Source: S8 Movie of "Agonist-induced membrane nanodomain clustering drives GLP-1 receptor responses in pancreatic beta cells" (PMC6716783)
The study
The authors examine how agonists affect the behaviour of the GLP-1 receptor (GLP-1R), a G protein-coupled receptor, at the plasma membrane, and its signalling and uptake, in beta cell lines and other cultured cells. They compare the agonist exendin-4 with two biased agonists derived from it, exendin-phe1 and exendin-asp3.

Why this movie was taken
It is one of four single-molecule recordings (vehicle, exendin-4, exendin-phe1, exendin-asp3); this one is exendin-asp3, 100 nM. Living CHO-K1 cells transiently express SNAP-tagged human GLP-1R at low level, labelled with the dye SNAP-Surface 549 (shown in grey/white) before the agonist was added. TIRF microscopy, 37 °C, images only the membrane close to the glass. Single panel. Blue marks are software overlays: detected particles and their tracked trajectories, not a second fluorescent marker. Images were acquired every 30 ms; cells were stimulated for 10–15 min. No clock or scale bar is visible in the frames supplied; many file frames are duplicates (992 frames).

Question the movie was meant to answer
How do individual labelled receptors behave in the plasma membrane in the presence of exendin-asp3?

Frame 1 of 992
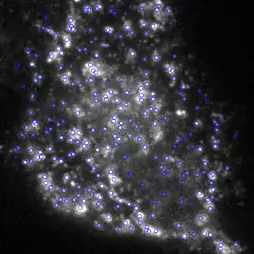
The plasma membrane of a living CHO-K1 cell pressed against glass carries human GLP-1 receptors, each with a SNAP tag that was dye-labelled at the surface before agonist was added. From other work, agonist binding makes this receptor activate Gs and raise cAMP, then recruit kinases and β-arrestins, gather in membrane nanodomains and clathrin-coated pits, and enter endosomes. Exendin-asp3 has been reported to favour strong internalisation compared with exendin-phe1. Tracking individual receptors tests whether agonist-occupied receptors still diffuse freely or become slowed, confined or clustered.

The cell is already in exendin-asp3, and its receptors are unevenly spread: faint, isolated spots lie between much brighter foci, some set in hazy patches in the cell's centre and along its lower margin. Dim spots are probably single receptors or small groups; the bright foci probably hold several receptors, in clusters or coated pits. The haze may be endosomes carrying labelled receptor just above the membrane, or folded membrane. Agonist cannot be credited with this pattern from one frame without the vehicle cell, since uneven expression or basal clustering could contribute. Nor can a still frame show mobility; the software circles mark detections only, and no trajectories have yet built up.

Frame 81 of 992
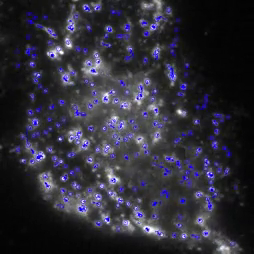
Most tracked receptors have stayed close to where they started over roughly 1.2 s (about 40 distinct frames at 30 ms): nearly nine in ten starting positions still carry a detection or track. Their paths fold into compact knots, and most bright foci hold nearly the same positions. This is what slowed or confined receptors would do, probably held in nanodomains, clathrin-coated pits or larger assemblies that diffuse slowly.

Not all receptors are held equally. Dim particles extend their paths somewhat more often than bright ones, most plainly as looping tracks in the darker membrane below the centre, which suggests a more mobile minority, although dim spots are also located less precisely. A few paths are elongated, including one along the thin process at the upper left and one through a focus near the upper right edge. These could be receptors following a narrow membrane fold, a carrier moving just beneath the membrane, or tracks jumping between neighbours.

In the companion vehicle cell, receptors spread much further: the tracked area grows about ninefold in 1.2 s, against about twofold here and 1.6-fold in the exendin-4 cell. This fits agonist-linked confinement, as other work found slower receptor movement after exendin-4 [PMC12021413]. Still, it is one cell per condition, and the vehicle cell is dimmer and grainier, which favours linking errors. No focus can be seen internalising.

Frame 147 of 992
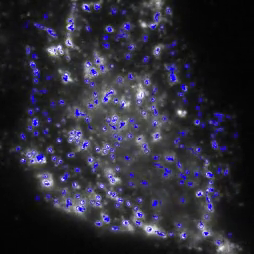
Over roughly another second, most receptor foci keep their places, so their confinement outlasts the first second of tracking. The clearest change lies above and right of the centre, where a short row of tracked foci loses its tracks and gives way to one bright, hazy focus. Receptors could be gathering there, but a receptor-rich endosome or fold coming close to the glass and hiding the row fits at least as well.

Left of centre, a patch first detected as a few elongated spots resolves into a ring of small detections by the end, probably because several receptor groups shifted slightly within it, although repeated splitting of one crowded signal by the software could look the same.

Just above the centre, a bright focus briefly joins its smaller neighbour through a curved band, and a track then follows that same arc. A receptor-carrying tubule or endosome just under the membrane would fit; a link between two neighbouring spots is also possible. Dimmer receptors near the left and right margins continue to wander.

One focus right of centre loses its tracks yet stays bright, so a track ending here does not mean internalisation.

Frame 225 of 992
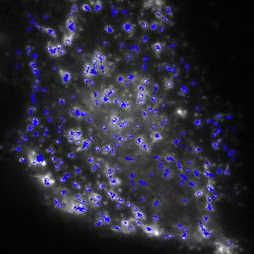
Most receptor assemblies remain anchored for another 1.2 s or so, but several change in appearance. The clearest case lies above and right of the centre: the hazy focus stays bright through the first half of the interval, then gives way to a short row of three or four separate foci. These lie almost exactly where a row was detected at the start of the movie, so the same anchored receptor groups have probably come back into view as a receptor-rich endosome or fold that covered them moved deeper or thinned. A compartment dividing or tubulating would be less likely to restore the earlier positions, though it cannot be excluded.

Near the upper right edge, the focus with the elongated path loses that track late on and reappears slightly inward and lower, which favours a mobile carrier or sliding cluster, though a switch between neighbours remains possible. The arc-shaped pair above the centre persists, supporting a lasting link. Dim receptors at the right margin still wander. The untracked bright focus right of centre is still present, so nothing shows it leaving the surface.

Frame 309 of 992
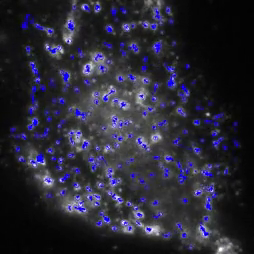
Receptors in the bright focus right of centre abruptly lose signal at the surface, while most other assemblies stay anchored for another 1.3 s or so. The focus is steady until just before mid-interval, then its fluorescence roughly halves within about 0.3 s, a loss far too fast for the cell's gradual bleaching. The software tracks the dimmer remainder in the same place. Part of a receptor-rich pit, vesicle or cluster may have moved inward out of the thin illuminated layer, or some receptors may have dispersed sideways. Uptake is therefore possible but not shown, and some receptors clearly remain. A long track briefly joins the focus to a fainter neighbour above, which could be a moving receptor or a linking error.

Above and right of the centre, the row of foci gives way again about midway to one compact focus with a haze around it. This recurrence fits anchored receptor groups that are covered and uncovered by a membrane compartment changing height, or a loose cluster that repeatedly stretches and rounds up.

The crowded patch above and left of the centre ends as three rounder, hazy foci in place of a linked chain. Receptors there may regroup over short distances, but the ending of the tracks that joined them accounts for part of the change.

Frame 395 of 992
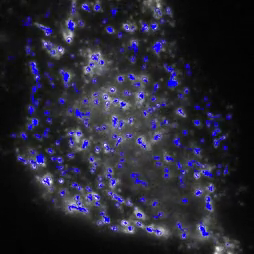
Most receptor assemblies stay anchored for another 1.3 s or so, while the crowded patch above and left of the centre loosens. Its three rounded foci first become linked along one side, then, from about midway through the interval, give way to a chain of four or five smaller foci in a grainy haze. The receptors remain within the patch, so they have probably spread over short distances within a flexible endosome or a loose membrane cluster. A small height change could also resolve spots that were already there. Either way, the three-focus arrangement was transient.

The arc-shaped pair above the centre loses its connecting track midway, yet both foci stay where they were. This weakens my earlier reading of a lasting physical link: a receptor passing between two anchored assemblies, or a tracking error, fits at least as well as a tubule.

Dim receptors below the centre and near the right margin still wander, so the mobile population persists. No focus shows a clear internalisation.

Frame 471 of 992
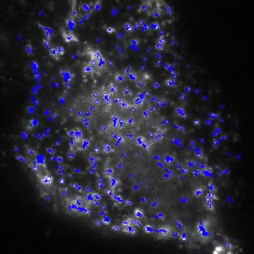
Most receptor assemblies remain anchored for another 1.1 s or so, and the clearest changes are again local changes of shape. Near the upper right margin, a compact focus loses its dense track around the middle of the interval, then lengthens into two adjoining foci. Its receptors have probably spread along a small endosome or loosened within a membrane cluster, though refocusing of two existing groups remains possible. A focus above the centre also extends toward its neighbour and ends with a faint curved band between them, which fits a flexible tubule or receptors spreading through the gap.

Several long tracks end, but their receptors mostly stay: the focus below the lengthening one remains bright in place, and a neighbour nearer the centre persists untracked as a hazy spot. These endings therefore do not show internalisation. In the crowded upper-left patch the four main foci persist amid shifting haze, so that arrangement is more stable than the last one. Dim receptors at the right margin still wander.

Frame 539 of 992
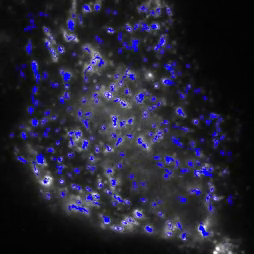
Receptors in the crowded patch above and left of the centre stretch into a branched strand over about 1 s, while most other assemblies stay anchored. The patch's lowest focus first lengthens, then from about midway sends a thin tail downward that a track follows and that persists to the end; its upper side also extends an arm. This stepwise, continuous extension favours a tubular endosome just beneath the membrane over a loose surface cluster, though a moving membrane fold could look similar. The four-focus arrangement I called more stable was only another passing shape.

Further toward the upper left margin, a bent chain of receptors straightens into a narrow row, consistent with another flexible carrier or fold. One focus above the centre brightens midway, then fades and broadens, perhaps as receptor-bearing membrane briefly neared the glass. The curved band noted above the centre is gone, so that link was transient. No complete internalisation is visible.

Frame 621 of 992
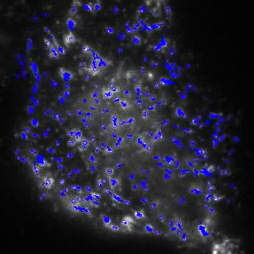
Receptors in the branched strand above and left of the centre draw back within about 1.2 s, while most other assemblies stay anchored. The downward tail is lost by about midway, then the lower left arm shortens and folds in beneath the main body, and the upper arm ends in a brighter bead. Extension followed by retraction fits a flexible tubular endosome just under the membrane, although a moving membrane fold is still possible.

Just below and to the right, receptors line up along a thin, straight oblique path, which loses its detections after midway and leaves only a faint streak. A tubule that partly lifted away from the glass, or lost receptor-rich membrane, would do this. Nearer the top of the cell, a short bar rounds up into one hazy focus.

At the lower left margin, the bright ring-like focus becomes dimmer and grainier late on. Its receptors may have spread or moved slightly deeper, but some remain in place, so this is not clear internalisation.

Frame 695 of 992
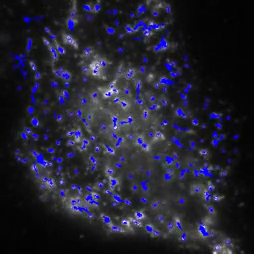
Receptors in the branched strand above and left of the centre collapse into one compact, hazy focus. The strand holds its shape for about half of this 1.1 s interval, then within roughly 0.2 s loses the link to the bead on its upper arm, leaving that bead as a separate, dimmer focus. A tubular endosome that rounded up and perhaps shed a fragment would fit, but the link may simply have lifted away from the glass, and the lost tracks exaggerate how abrupt the break looks.

Just below and to the right, the faint oblique streak persists. Late on, the receptor focus at its lower end brightens and grows short arms, one toward the streak, which supports a membrane tubule still lying near the surface. The hazy focus nearer the upper left margin lengthens into a short bar at about the same time.

Most other assemblies stay anchored, so these shape changes remain local, and none clearly shows uptake from the surface.

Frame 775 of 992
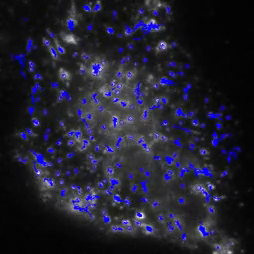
Receptors in the armed focus above the centre come apart into separate small foci, while most other assemblies stay anchored for another 1.2 s or so. The arms first brighten and close into a wedge, then within roughly 0.2 s around mid-interval the wedge dims to a loose group of spots. The oblique streak above also fades. A tubular endosome that broke up or partly lifted from the glass would fit both; receptors spreading within a surface fold is less likely but possible. I took the streak's persistence as support for a lasting tubule, but it too was transient.

The collapsed strand nearby stays compact, so its rounding was not a flicker. Near the lower right margin, a rounded focus lengthens late toward its neighbour, forming a short strand, probably another flexible carrier.

The focus near the upper right edge loses its dense track late yet stays bright in place, again not internalisation. Dim receptors at the right margin still wander.

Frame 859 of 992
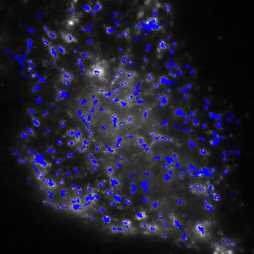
Receptors in the collapsed strand above and left of the centre loosen and then gather again within about 1.3 s, while most other assemblies stay anchored. The compact focus loses its dense track early and opens into several grainy spots in haze, which stay irregular through mid-interval and end as one bright, compact focus. A flexible endosome just under the membrane, changing shape or height, would fit. I called its rounding more than a flicker, but that compact state was itself interrupted.

Right of the centre, two neighbouring foci end as a longer chain of small spots, perhaps receptors along an extending tubule or a membrane fold. The short strand near the lower right margin does the opposite: its long track ends late, leaving a row of separate foci.

Near the upper left process, a focus loses its track before mid-interval yet ends as a bright point, so its receptors were not clearly internalised. Dim receptors at the right margin still wander.

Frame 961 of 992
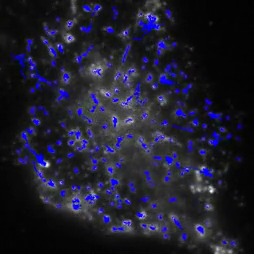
Receptor-bearing membrane near the lower right margin reorganises abruptly in the last half second of this 1.5 s interval, while most assemblies stay anchored. The row of foci there holds until late, then a hazy bridge rises toward the tracked assembly above, and the whole group brightens into an irregular branched patch as its tracks are lost. Endosomal tubules gathering or moving closer to the glass would fit, as would a shifting membrane fold; fresh receptor clustering seems less likely at this speed.

At the lower left margin, a bright focus emerges late beside the densely tracked assembly, perhaps another carrier approaching the surface. The long track running up the margin could be its motion or a linking error.

The chain right of the centre keeps a thin, faint tail toward the margin, supporting an extended tubule or fold. The collapsed strand above and left of the centre opens into grainy spots again, so its compact state keeps recurring without lasting. No receptor group is clearly seen internalising.

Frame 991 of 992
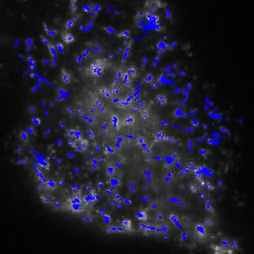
Receptor-bearing membrane near the lower right margin loses its sudden brightness almost at once, while most assemblies stay anchored through this final half second or so. Within roughly 0.2 s the branched patch gives way to separate, dimmer foci, and a thin strand still reaches toward the tracked assembly above at the end. So quick a reversal makes my earlier idea of tubules gathering less likely; membrane or endosomes briefly moving nearer the glass fits better.

The bright focus at the lower left margin likewise dims from about midway, consistent with a carrier that approached and then moved deeper or sideways, though uptake cannot be concluded.

The wandering path at the upper left margin ends, as does a longer track left of the centre, where only small, faint detections remain. Elsewhere receptors outlast their tracks: a focus near the upper left persists as a hazy spot, and so do parts of the ring-like patch left of the centre. Long-lived confinement beside a somewhat more mobile minority is the lasting pattern. Tracks in the vehicle cell wander far more, so the confinement is probably linked to agonist, although one cell per condition, with different brightness, cannot prove it.

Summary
GLP-1 receptors in the plasma membrane couple to Gs. In other work, exendin-4 slows their movement and increases their association with clathrin [PMC12021413], and exendin-asp3 removes them rapidly from the surface of CHO-K1 cells [PMC5913239]. Exendin-asp3 was already present here, so the movie samples a treated state, not its onset. At 30 ms per distinct image it spans about 15 s, during which the cell's fluorescence fades gradually by over a third, probably through bleaching.

Most tracked foci stayed confined from the first second: 88% of starting positions were still occupied after 1.2 s and 60% near the end, against 30–40% expected by chance. The ring-like patch left of the centre kept its place throughout. Dimmer particles extended their paths somewhat more often than bright ones, and in many intervals so did those near the right margin.

Some groups changed. Above and right of the centre, a row of foci gave way to a bright haze, reappeared in its starting positions (about 3.4 s), then became compact again, probably as membrane beneath it changed height. The bright focus right of centre lost about half its signal within 0.3 s (about 4 s). The patch above and left of the centre stretched into a branched strand (8.1 s), retracted (9.3 s) and collapsed (10.4 s), then loosened and gathered again, probably a flexible endosome just under the membrane, though a moving fold remains possible. Near the lower right margin, receptor-bearing membrane brightened and dimmed within about half a second (14–15 s). No complete internalisation could be identified.

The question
With exendin-asp3, most tracked receptors or small receptor groups are slow or confined, many in bright foci, beside a somewhat more mobile, dimmer minority. Frames 81, 225, 539 and 991 show compact tracks covering most foci.

The companion cells suggest that this reflects the agonist. Over 1.2 s the tracked area grows about 1.9-fold here and 1.6-fold with exendin-4, but about 9-fold in vehicle and 10-fold with exendin-phe1. The receptor pattern also changes more here than with exendin-4: its correlation with itself falls to 0.72 after 1.2 s and about 0.35 after 10 s, against 0.87 and 0.66.

This is one cell per condition. The vehicle and exendin-phe1 cells are dimmer and grainier, so linking errors may exaggerate their mobility, whereas crowded bright foci here may not be single receptors and may include endosomal signal. Diffusion coefficients need the track data from many cells.

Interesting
1. Receptors in the ring-like patch left of the centre held a similar arrangement for about 15 s. They may sit on a long-lived flat clathrin lattice or a cluster of pits. Confidence is moderate for persistence, low for identity. Two-colour TIRF with clathrin light chain, plus clathrin knockdown, would test it.

2. The compartment above and left of the centre repeatedly extended, retracted and rounded up. It could be a tubular endosome sorting receptor. Confidence is moderate for the shape change, low for the compartment. A cleavable SNAP label stripped from the surface would show whether its receptors are internal; endosome markers and nocodazole would test identity and microtubule dependence.

3. The focus right of centre lost half its signal in about 0.3 s and kept the rest in place. Part of it may have been taken up or moved deeper, or receptors may have dispersed. Confidence is high for the sudden loss, low for the cause. Simultaneous TIRF and widefield imaging would separate inward movement from dispersal, and a pH-sensitive tag or dynamin inhibition would test uptake.

